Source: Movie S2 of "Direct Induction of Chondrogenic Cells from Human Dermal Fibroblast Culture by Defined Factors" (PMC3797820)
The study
The authors transduce cultured human dermal fibroblasts (neonatal foreskin) with retroviruses carrying c-MYC, KLF4 and SOX9, and test whether this changes cell identity towards the cartilage lineage.

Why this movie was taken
It is part of a time-lapse analysis of which cells in the culture respond to the factors. Before the factors were added, cells received a lentiviral reporter in which human COL11A2 promoter/enhancer sequences, intended to be active in chondrocyte-lineage cells, drive EGFP and a puromycin-resistance gene; they were also nucleofected with Slc7a1, a receptor for the retrovirus. Cells were replated in a well of a 6-well plate right after retroviral transduction and kept without puromycin, so non-expressing cells were not selected against. This is the GFP channel only, shown in grey (brighter = more reporter signal); Movie S1 is the phase-contrast counterpart. Single panel, one image every 8 h for 14 days (42 frames). No clock or scale bar.

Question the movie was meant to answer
Is COL11A2 reporter signal present in the culture at the start, and does its presence, location or intensity change over the two weeks?

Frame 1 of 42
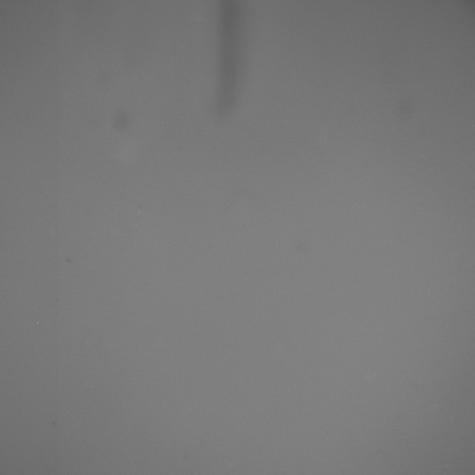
The culture begins as human foreskin fibroblasts, mesenchymal cells that normally secrete type I and III collagen and keep cartilage genes silent. They have just been given retroviruses carrying c-MYC, KLF4 and SOX9. In cartilage, SOX9 binds enhancers of matrix genes such as COL2A1 and COL11A2, with SOX5 and SOX6 as partners; c-MYC and KLF4, known from pluripotency reprogramming, probably help by driving proliferation and loosening the fibroblast programme. Retroviral genes must integrate, which for these vectors generally requires division, and then be transcribed and translated, so any response should lag infection by a day or more. The COL11A2 sequences driving EGFP serve as the readout: a cell should light up only once its transcription factors can engage that chondrocytic enhancer.

At the start, no cell shows reporter signal above background. The field is an even haze, probably medium and plate autofluorescence, with no cell-shaped source, and the few faint specks are too small to be read as expressing cells. The fibroblasts themselves are invisible in this channel, so darkness means reporter off or below detection, not absence of cells. That argues against a pre-existing, strongly COL11A2-active cell in this field, though weak expression or a silent, unintegrated reporter cannot be excluded.

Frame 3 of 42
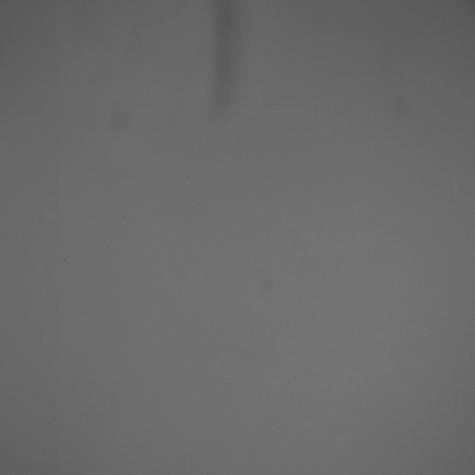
The fibroblasts still keep the COL11A2 reporter off, or near the detection limit, about 16 h after the first image. This fits a culture still at the early steps. The paired phase-contrast movie shows the cells already attached and spreading, but the retroviral genomes must enter the nucleus at division and integrate before c-MYC, KLF4 and SOX9 protein can build up. SOX9 would then have to reach the reporter's enhancer and EGFP would have to mature and accumulate, so silence this early cannot separate cells that will respond from those that never will.

One small spindle-shaped cell carries a trace of signal that puts it among the brightest one percent of cells in the field, but a few other cells reach the same level, so it could as well be autofluorescence.

The whole field dims steadily and evenly, by about 12% so far, which points to falling background, perhaps bleaching of fluorescent medium components such as riboflavin, and not to cells losing reporter expression.

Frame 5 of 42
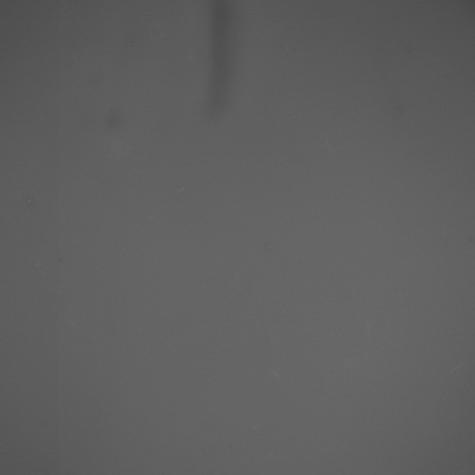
One small cell keeps a trace of reporter-channel signal about 32 h after the first image, while nearly all the other fibroblasts stay dark. The faint spot stays with the same small spindle-shaped cell in the paired phase-contrast movie through these images, and the cell remains among the brightest one percent in the field. That persistence is what a cell slowly accumulating EGFP should show, but a granule carried by the cell would look the same. The even dimming of the haze continues and still reads as loss of background.

The silence elsewhere is only weakly informative. Many dividing cells have probably integrated the retroviruses and begun making c-MYC, KLF4 and SOX9, a step this channel cannot show. If so, early SOX9 is not enough to drive detectable EGFP in most of them: its level may still be too low, they may lack partners such as SOX5 and SOX6, which assist it in cartilage, or they may not carry a working reporter. Because the reporter is a separate lentiviral insert, its silence does not directly report whether the native COL11A2 locus is closed.

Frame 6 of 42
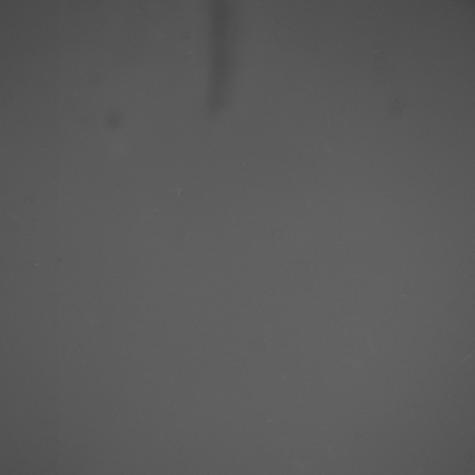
The faintly marked cell appears to have divided, and its signal is carried by the products, about 40 h after the first image. Where one small spindle-shaped cell lay, the paired phase-contrast movie now shows two or three small cells touching one another, and the signal over them has strengthened until they are the brightest of more than 400 cells in the field, although still only just above the haze. Debris or a single autofluorescent granule would not be expected to brighten and split with a cell. This favours a first trace of COL11A2-driven EGFP in one cell and its daughters, although a neighbour could have joined them and two images cannot prove descent.

The other fibroblasts, which are more numerous and mostly larger, remain dark apart from a few weak spots. For now any response to the factors is therefore rare. The background dims only a little more.

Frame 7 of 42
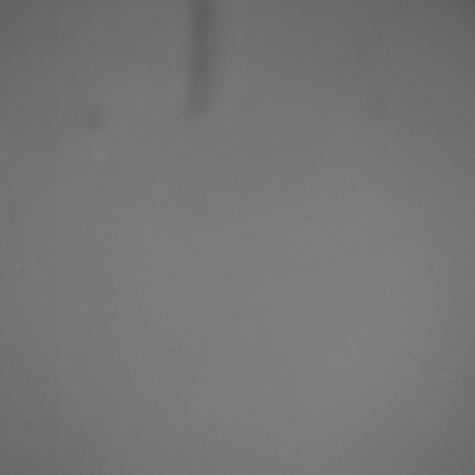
The faintly marked cell group grows to about four or five small cells about 48 h after the first image, and the reporter-channel signal is present over each of them. The paired phase-contrast movie shows them in a tight cluster at the same site. A signal that is present in every member as the cells multiply must be renewed, because inherited granules or old protein would be diluted by division. This supports weak, continuing COL11A2-driven EGFP in one small lineage, though the signal is still only slightly above the haze.

A few large, spread fibroblasts elsewhere also show faint streaks, comparable in strength. These are single cells and could be autofluorescent or have a leaky reporter.

The whole field brightens by nearly a third in this interval, evenly, including areas with no cell-shaped source, and the whole field shifts sideways, so the plate was probably handled for a medium change. Fresh riboflavin and serum would restore the background, which fits bleaching of medium as the cause of the earlier dimming.

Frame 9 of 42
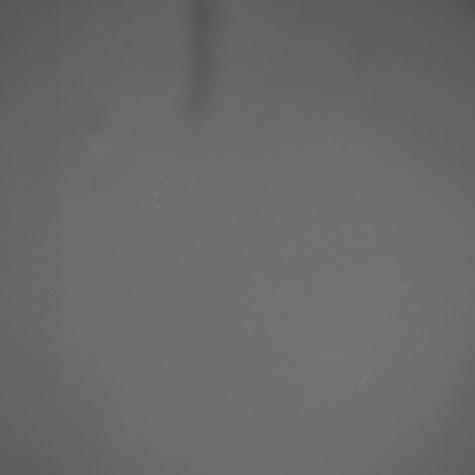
The marked cells have become a small colony of about a dozen about 64 h after the first image. The granular cluster is not debris: its grains coincide with small, closely spaced cells in the paired phase-contrast movie, at the site where one faint cell lay a day and a half earlier. Each cell is about as bright as before, so EGFP must be made at least as fast as division dilutes it. That is good evidence, though at very low intensity, that the COL11A2 enhancer is active in this lineage. A dozen cells in that time means doubling in well under a day, which c-MYC could drive, unless some neighbours joined.

Elsewhere, a few blurred, spindle-like smudges match large, spread fibroblasts that crawl between images. They do not multiply or brighten steadily, so autofluorescence from NADH, flavins or lysosomes, or a leaky reporter, explains them better than a response. Most cells in the field stay dark. The haze dims again after its jump, consistent with fresh medium bleaching.

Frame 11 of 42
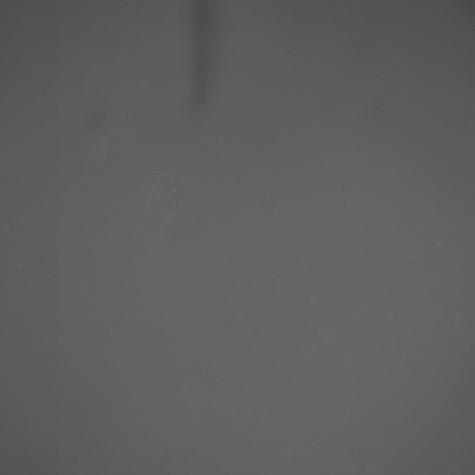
The reporter-positive colony expands about 80 h after the first image, from roughly a dozen cells to about 30 in two 8 h steps. The paired phase-contrast movie shows small, compact cells under the patch of bright points, each taking up about the same area as before, so added cells and not spreading account for the wider patch. Doubling in about 12 h is fast for human fibroblasts and fits c-MYC-driven division, though a few neighbours may have been drawn in.

The signal per cell hardly changes, yet it is specific. A second compact cluster of similar size and packing lies in the same field in phase contrast and shows nothing above the haze here. Crowding, autofluorescence or scattered light would have marked both, so weak COL11A2-driven EGFP in this one lineage is the better reading. The dark cluster may lack enough SOX9 or a working reporter, and it shows that growing as a compact colony is not enough to light up. Elsewhere the faint spindle-like cells move without gaining signal.

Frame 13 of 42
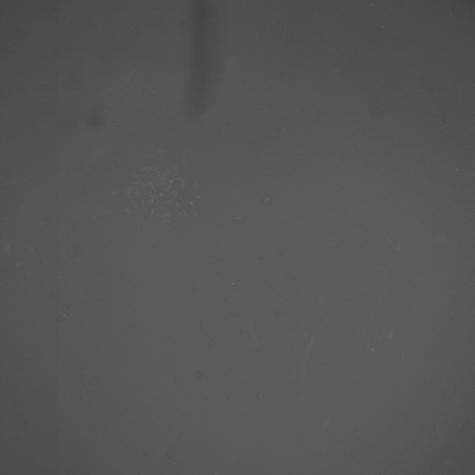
The reporter-positive colony more than doubles again in 16 h, to about 80 cells about 96 h after the first image. Its area also doubles, so cell number and not spreading drives the growth, with each cell taking up slightly less room. Loose cells form a fringe beyond the crowded middle. c-MYC-driven division of a transduced founder is a plausible engine, but factor expression is not visible here.

Each cell is still only faintly above the haze and about as bright as before. Because the cells have multiplied more than sixfold since 64 h without dimming, EGFP must be replenished in most of them, which fits steady, weak activity of the COL11A2 enhancer passed through division. The paired phase-contrast movie again supplies the control: other compact clusters, one close by and one at the far side, are as densely packed and remain dark. They may have received the growth-promoting factors but too little SOX9, or have no working reporter.

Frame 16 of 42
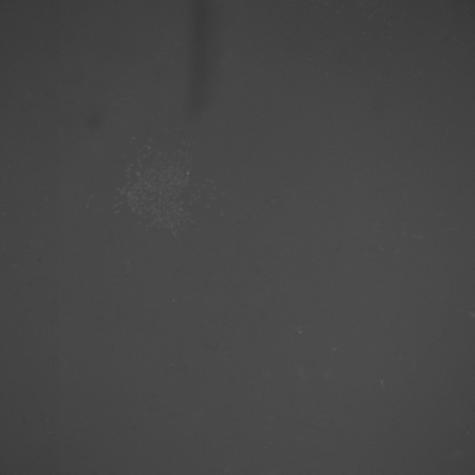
The reporter-positive colony doubles once more, to about 180 cells, and its cells begin to brighten individually about 120 h after the first image. It takes 24 h this time, so growth is slower than before. Area doubles as well, with an uneven edge and a few loose cells beyond it, while the space per cell shrinks by roughly an eighth: the cells spread outward as a cohesive group and pack slightly tighter. The paired phase-contrast movie shows them as small and compact, unlike the long fibroblasts around them.

The colony's signal above the surrounding haze roughly doubles over these three steps, far more than tighter packing could add, and the haze itself falls. COL11A2-driven EGFP is therefore probably building up per cell, perhaps as SOX9 accumulates or as slower division dilutes the protein less. Equally crowded clusters seen in phase contrast stay dark. Outside the colony, isolated specks change position without brightening.

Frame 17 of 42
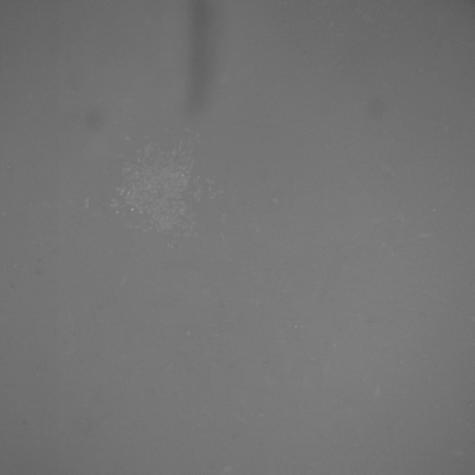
The colony keeps growing, by roughly a quarter in area, about 128 h after the first image. Its crowded core keeps its place, while small groups of reporter-positive cells just beyond its edge become more distinct, probably by migration or division at the margin. The whole field brightens evenly in this one interval, as it did at about 48 h. That again suggests fresh medium, or a change in lamp or exposure, and not reporter activation across the culture.

The colony's own signal above the nearby haze also rises, continuing the increase of the previous day. New EGFP would do this, but a stronger lamp would too, so this single step cannot divide them. Autofluorescence of packed cells is not a good explanation for the signal itself, since equally packed clusters in the paired phase-contrast movie stay dark.

One bright point at the colony margin fades while others appear at a different part of the edge. Such brief points fit rounded dividing or dying cells, or cells on the move. Isolated specks elsewhere shift without sustained brightening.

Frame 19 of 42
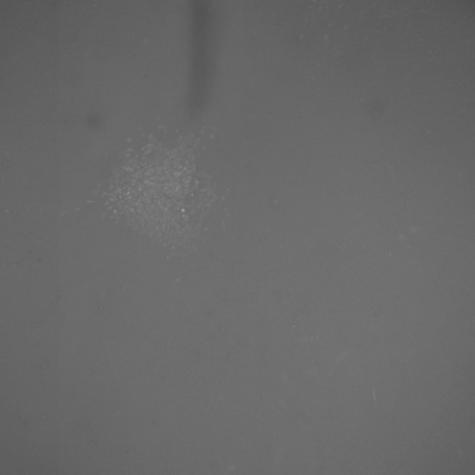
The colony grows outward and takes in its own fringe about 144 h after the first image, reaching roughly 350 cells. The small groups that lay just beyond its edge are now joined to the main patch by cells filling the gap, and the margin also advances on the other sides over both 8 h steps. Division at the edge, migration of the satellite groups, or both would do this. The cells appear as separate grains, and the paired phase-contrast movie shows them small and compact, having lost the long fibroblast shape, while fibroblasts still stream around them.

The core's signal above the haze rises by about 40% while the haze dims, with little change in cell spacing, so COL11A2-driven EGFP is probably still accumulating. The glow is broad instead of confined to a few cells, as expected if most of the lineage is active. The bright point at one margin lasts one interval and is then gone, while another appears on the opposite side, more like rounded or dying cells than a lasting change. The dense fibroblasts outside remain dark or nearly so.

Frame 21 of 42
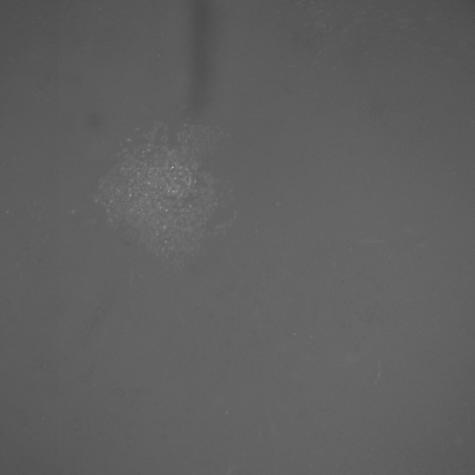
The colony's reporter signal now rises fastest in its inner cells, about 160 h after the first image. The core gains more than 40% above the haze over the two 8 h steps, while the colony's area grows by about a quarter and its cells are packed only slightly tighter. Crowding therefore explains little of the gain, and the haze falls throughout.

One part of the core becomes brighter than the rest and stays so in both later images. This is uneven signal that lasts, unlike the brief bright points. More than half of the brightest points in the core also hold their places for 8 h, far more than chance would give. It fits a reporter that is weakly on across the lineage and stronger in a subset, for instance in cells with more SOX9 or with slower division. Cells may be starting to pile up in the centre, which would add to the difference.

Outside the colony, the now confluent fibroblasts show no clear signal.

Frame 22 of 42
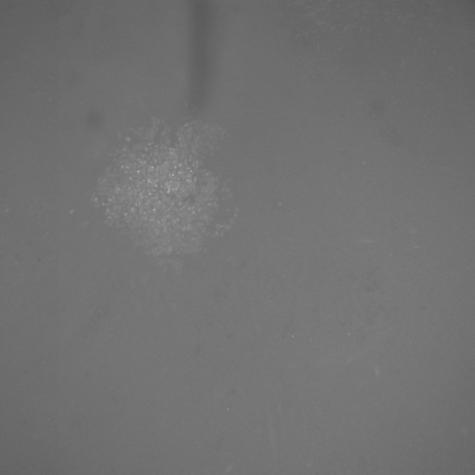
The colony gains little area about 168 h after the first image, but its upper lobe becomes a clearer, more continuous part of the group. Small cells remain crowded through the interior.

The brighter zone in the core persists and includes more cells. Its signal above the haze rises by about a fifth, the same pace as in the preceding steps, which supports continuing build-up of COL11A2-driven EGFP. The whole field also brightens evenly in this interval, as at about 48 and 128 h. Fresh medium would mainly add background, whereas stronger illumination would also scale up the colony, and since the haze rises by a similar fraction this step alone cannot separate them. The useful test is whether the core keeps its extra signal as the haze falls.

A faint textured patch far from the colony, already present in the previous image, is slightly clearer. In phase contrast the cells there are dense, but so is most of the dish, which stays dark, so crowding alone does not explain it. It could be a second, weaker group of reporter-active cells.

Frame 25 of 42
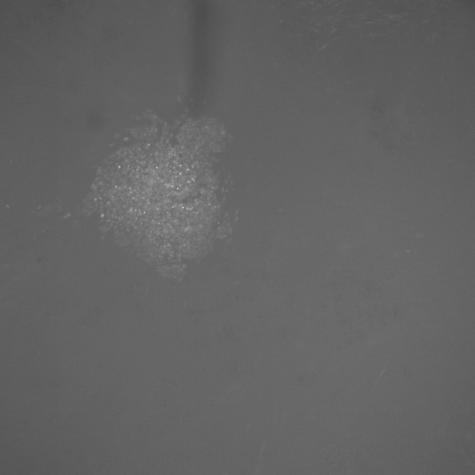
The colony's reporter signal increases by about half in 24 h, about 192 h after the first image. The haze falls at each 8 h step while the crowded interior brightens, so the colony passes the test I set and its glow is not part of the medium background. Dense-cell autofluorescence is also unlikely, because equally dense regions in the paired phase-contrast movie stay dark. COL11A2-driven EGFP accumulating in this lineage is the best reading.

Growth is uneven: cells extend a tongue beyond the lower margin, mostly in the first step, while the upper lobe fills in and brightens but stays set off by a narrow cleft. Division plus outward migration probably does this.

More than half of the bright points in the core hold their places for 8 h. They are probably cells with more EGFP, although some may be rounded cells lodged in the layer. The distant patch resolves into faint, elongated streaks resembling aligned fibroblasts, a different organisation from the compact colony. They also gain a little, while other confluent fibroblasts do not, so weak reporter activity there is possible.

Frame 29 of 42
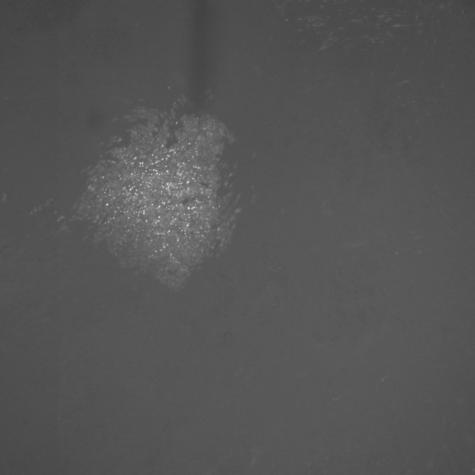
More cells inside the colony now give compact, bright signals about 224 h after the first image, while outward growth is slow. The core gains another half over the four 8 h steps, and the bright points multiply from the core toward the left margin and the lower half. They brighten while the haze falls, so contrast alone cannot explain them. About 60% of the brightest hold their places from one image to the next.

This strengthens the case for COL11A2-driven EGFP that is stronger in some cells than in their neighbours. Uneven SOX9 dose, reporter state or cell state could make them differ, even within one clone. The upper lobe and lower tip remain more diffuse and dimmer, but their signal roughly doubles too, so the whole colony is gaining, with the core ahead.

Cells along the right margin look elongated and loosely aligned, unlike the grainy interior. Ordinary fibroblasts fill the space around them in phase contrast and are dark here, so these are probably reporter-positive cells moving out of the colony. The distant streaked patch also gains by about two thirds, as large a proportion as the core, but remains far fainter: probably a second, weaker group of responding cells.

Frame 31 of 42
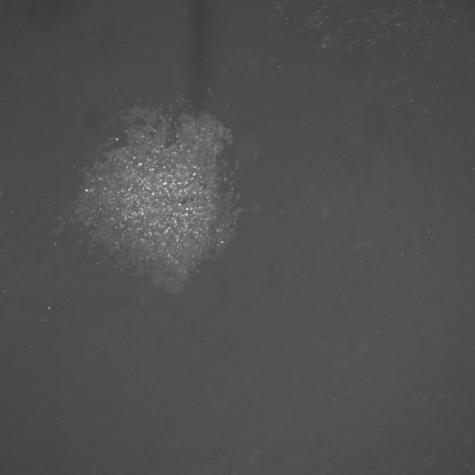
The colony gains signal everywhere while its outer size hardly changes, about 240 h after the first image. Cells in the middle now form a more continuous bright zone, finely packed with points, and the haze falls slightly, so added medium background cannot explain the gain. The core rises by about 15%, and the dimmer upper lobes and lower tip rise by a larger proportion, a fifth to a third. COL11A2-driven EGFP building up across the colony, with the periphery following the core, fits well, although thickening layers could add to it.

The cleft and a small dark gap in the core hold their places. In phase contrast the cleft contains elongated cells, so it is a strip of reporter-negative cells and not an empty space. More than half of the brightest points keep their positions over 8 h and about a third over 16 h or more; the rest change as cells move, divide or change shape. The points are therefore largely persistent bright cells.

Sharp specks newly appear at the margin and well outside the colony; after a single image they fit shed, dying cells or debris better than newly responding fibroblasts.

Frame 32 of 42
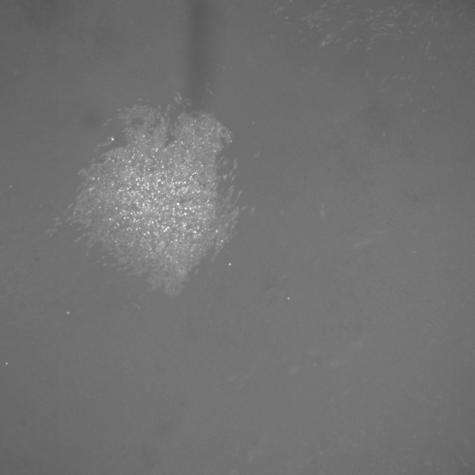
The colony holds its size and keeps its signal about 248 h after the first image, with only a small gain at its periphery. The whole field brightens evenly, as at about 48, 128 and 168 h. The haze rises by more than 40%, but the core's excess over it stays the same to within about 1%. A stronger lamp would have scaled both, so this is added fluorescence, most simply from fresh medium.

Core cells remain the brightest, while the upper lobes and lower tip stay dimmer and more diffuse, consistent with COL11A2-driven EGFP persisting through the colony at different levels. More than half of the brightest points keep their places, so they are mostly lasting bright cells. Cells along the right and lower-left margins look elongated and loosely aligned, unlike the packed interior. They carry signal where the surrounding fibroblasts do not, so they are probably colony cells spreading or migrating outward.

Most sharp specks outside the colony have moved or been replaced, supporting loose dead cells or debris, perhaps disturbed by feeding. The distant streaked cells stay faint.

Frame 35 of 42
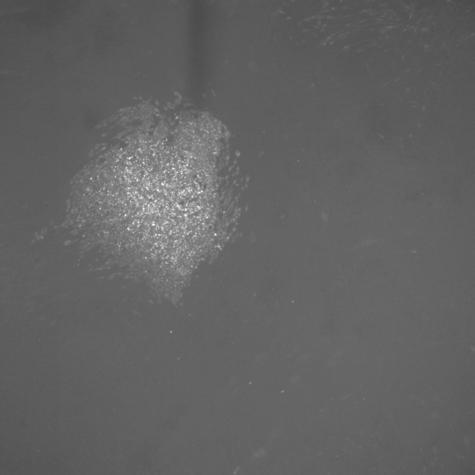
The colony now shows two cell behaviours more clearly, about 272 h after the first image: a packed, bright interior and a loosening, dimmer fringe. Interior cells gain about another sixth as the haze falls at each 8 h step, and the grainy bright zone extends down toward the lower tip and up toward the base of the lobes. This fits COL11A2-driven EGFP building up in more cells. Part of the gain may be thickness, because in phase contrast the centre begins to darken as if cells were piling into layers.

Along the left and lower-left margins, elongated cells separate and a thin trail moves farther outward, so migration probably drives much of this modest expansion. These cells are dim, perhaps because they receive less SOX9 or are flatter, but they are reporter-positive: the confluent fibroblasts beyond them give no signal. They are therefore probably colony cells and not untransduced neighbours. The upper cleft is being narrowed by bright cells on its sides.

About half of the brightest points persist between images within the lasting glow. The distant streaked cells remain faint and do not gain in this interval.

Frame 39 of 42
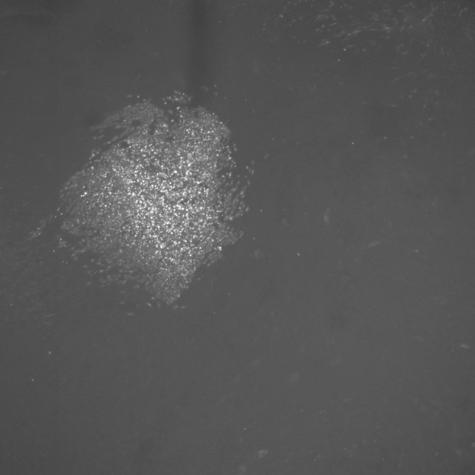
The reporter response strengthens at the colony's periphery while the core levels off, about 304 h after the first image. Over these four 8 h steps the core gains about 10%, mostly early on, whereas the right lobe gains about a fifth and the left lobe and lower tip about a quarter to a third. Bright, grain-like cells appear in the right lobe, and the colony's area increases by roughly an eighth. The haze falls throughout, so added medium background cannot explain this. COL11A2-driven EGFP building up in later-responding cells, probably as SOX9 engages the enhancer, fits best, though movement of expressing cells could contribute. In phase contrast the colony's centre is now markedly dark and thick, so the core's extra brightness partly reflects stacked cells.

The left lobe is still much dimmer than the core, with elongated cells, and a dark seam sets it off. It may hold cells with less SOX9 or a thinner layer.

Compact bright cells collect in what remains of the upper cleft and along the margins; a cluster near the left edge lasts at least 8 h. They may be rounded expressing cells or dying ones. The distant streaked cells brighten a little, still far below the colony.

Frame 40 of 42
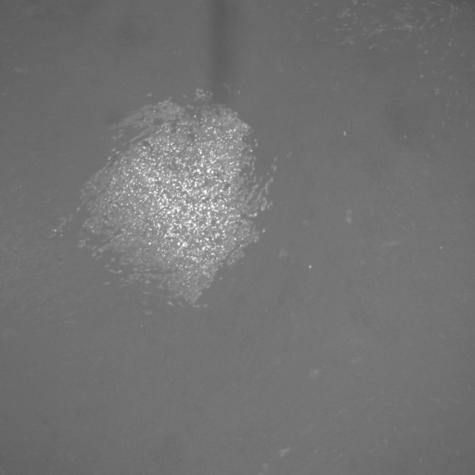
The colony keeps its signal pattern and size about 312 h after the first image, with no new reporter response. The whole field brightens evenly, by about a third, as at about 48, 128, 168 and 248 h. Everything fixed to the dish also shifts sideways together, so the plate was probably handled for feeding. The raised background accounts for most of the colony's lower contrast. The core's signal above the haze also drops by about a tenth, with softer grain, and the lobes by about a twentieth; so abrupt a fall in a stable protein is better explained by a change of focus or plate position than by cells losing EGFP.

Cells in the core, the right lobe and down toward the tip remain brightest, consistent with sustained COL11A2-driven EGFP, while the left lobe and lower-left fringe stay dim. The compact cluster near the left edge has gone and the bright points in the cleft are fewer or fainter. That favours loosely attached, rounded or dying cells, perhaps washed away, over stable expressing cells.

Along the right margin, elongated reporter-positive cells stand out more clearly from the packed interior and are probably migrating outward. The distant streaked cells remain faint.

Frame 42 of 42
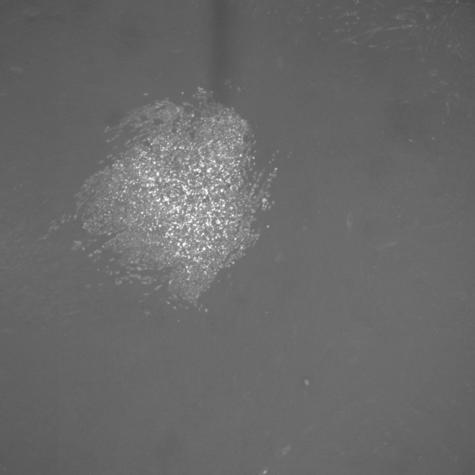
The colony ends the two weeks with its reporter signal sustained, about 328 h after the first image. The core's excess over the haze is flat across these last steps, so its sharper contrast comes from the falling haze, not from more EGFP. The right lobe still gains slightly and reaches about two thirds of the core's level, and grainy signal stays strong toward the base of the lower tip. The core has therefore reached a plateau while parts of the periphery catch up.

Elongated cells along the left lobe and lower-left fringe spread slightly outward and loosen, probably by migration, and remain dim but above the dark fibroblasts around them. A compact bright group at the right margin lasts about 8 h and could be rounded expressing or dying cells.

Overall, signal was undetectable at the start, appeared as a trace in one small cell within the first two days, and stayed with its apparent descendants as they multiplied and then brightened. That fits SOX9 engaging the COL11A2 enhancer in a rare responding lineage, with a second, much weaker patch at a distance. Reporter activity alone does not show that these cells make cartilage matrix.

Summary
Foreskin fibroblasts received c-MYC, KLF4 and SOX9. SOX9 binds Col11a2 at promoter and intronic chondrocyte enhancers in rat chondrocytes (PMC2852419), so EGFP should appear only where a cell can engage that element. c-MYC and KLF4 probably drive division and loosen fibroblast identity; no factor is visible here. At the start no cell is marked. From about 16–40 h one small cell carries a faint trace of signal, and by 48 h it lies in a cluster of four or five small cells, all faintly marked. The group reaches about 12 cells at 64 h, 80 at 96 h and 350 at 144 h, doubling roughly every 12 h at first and then more slowly. Signal per cell is weak and steady until about 96 h, then rises: the core brightens about eightfold between 128 and 304 h and levels off, while the lobes and tip follow. The paired phase-contrast movie shows the rest of the dish becoming confluent, with other compact clusters that stay dark. This order fits early, weak COL11A2 enhancer activity in one rare lineage, inherited as it multiplies and strengthened later.

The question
No cell shows detectable COL11A2 reporter signal at the start (frame 1). A trace is localised to one small cell in frames 3–6, to a growing cluster by frames 7–9, and to one colony thereafter; its intensity rises clearly from about frame 16 to frame 39 and is sustained at frame 42. A distant patch of elongated cells gains much weaker signal from about frame 21; most other cells stay dark. So the movie answers that signal is absent or below detection at first, then appears locally and grows. Dense cells of the same culture that stay dark argue strongly against autofluorescence or crowding as the source, and the medium-change jumps add haze without lasting change in the colony. The first hours remain uncertain, because the trace is near the detection limit and a few other cells match it. Late core brightness includes some effect of piled-up cells. It is one field, and it does not show cartilage matrix.

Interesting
The response is rare: among some two to three hundred cells at the start, one lineage becomes strongly positive. Other compact, fast-growing clusters stay dark, so proliferation and the loss of fibroblast shape are not enough to switch on this reporter. They may lack SOX9, or may simply lack a working reporter. I am confident of the difference, not of its cause. Staining each cluster for SOX9, and testing it for the reporter insert, would decide.

Weak signal comes early and strong signal days later. SOX9 may accumulate, slower division may dilute EGFP less, or cell contact may boost the enhancer as mesenchymal condensation promotes cartilage in the embryo. I am fairly sure of the order. Replating young colony cells at different densities, with a constitutive second fluorophore to correct for thickness and dilution, would test it.

Elongated, dim cells line parts of the margin and loosen outward late on. They carry signal where neighbouring fibroblasts do not, so they are probably colony cells migrating out, perhaps partly reverting. Tracking them every 15–30 min, with the lineage labelled, would show whether they came from the colony and whether they lose EGFP.

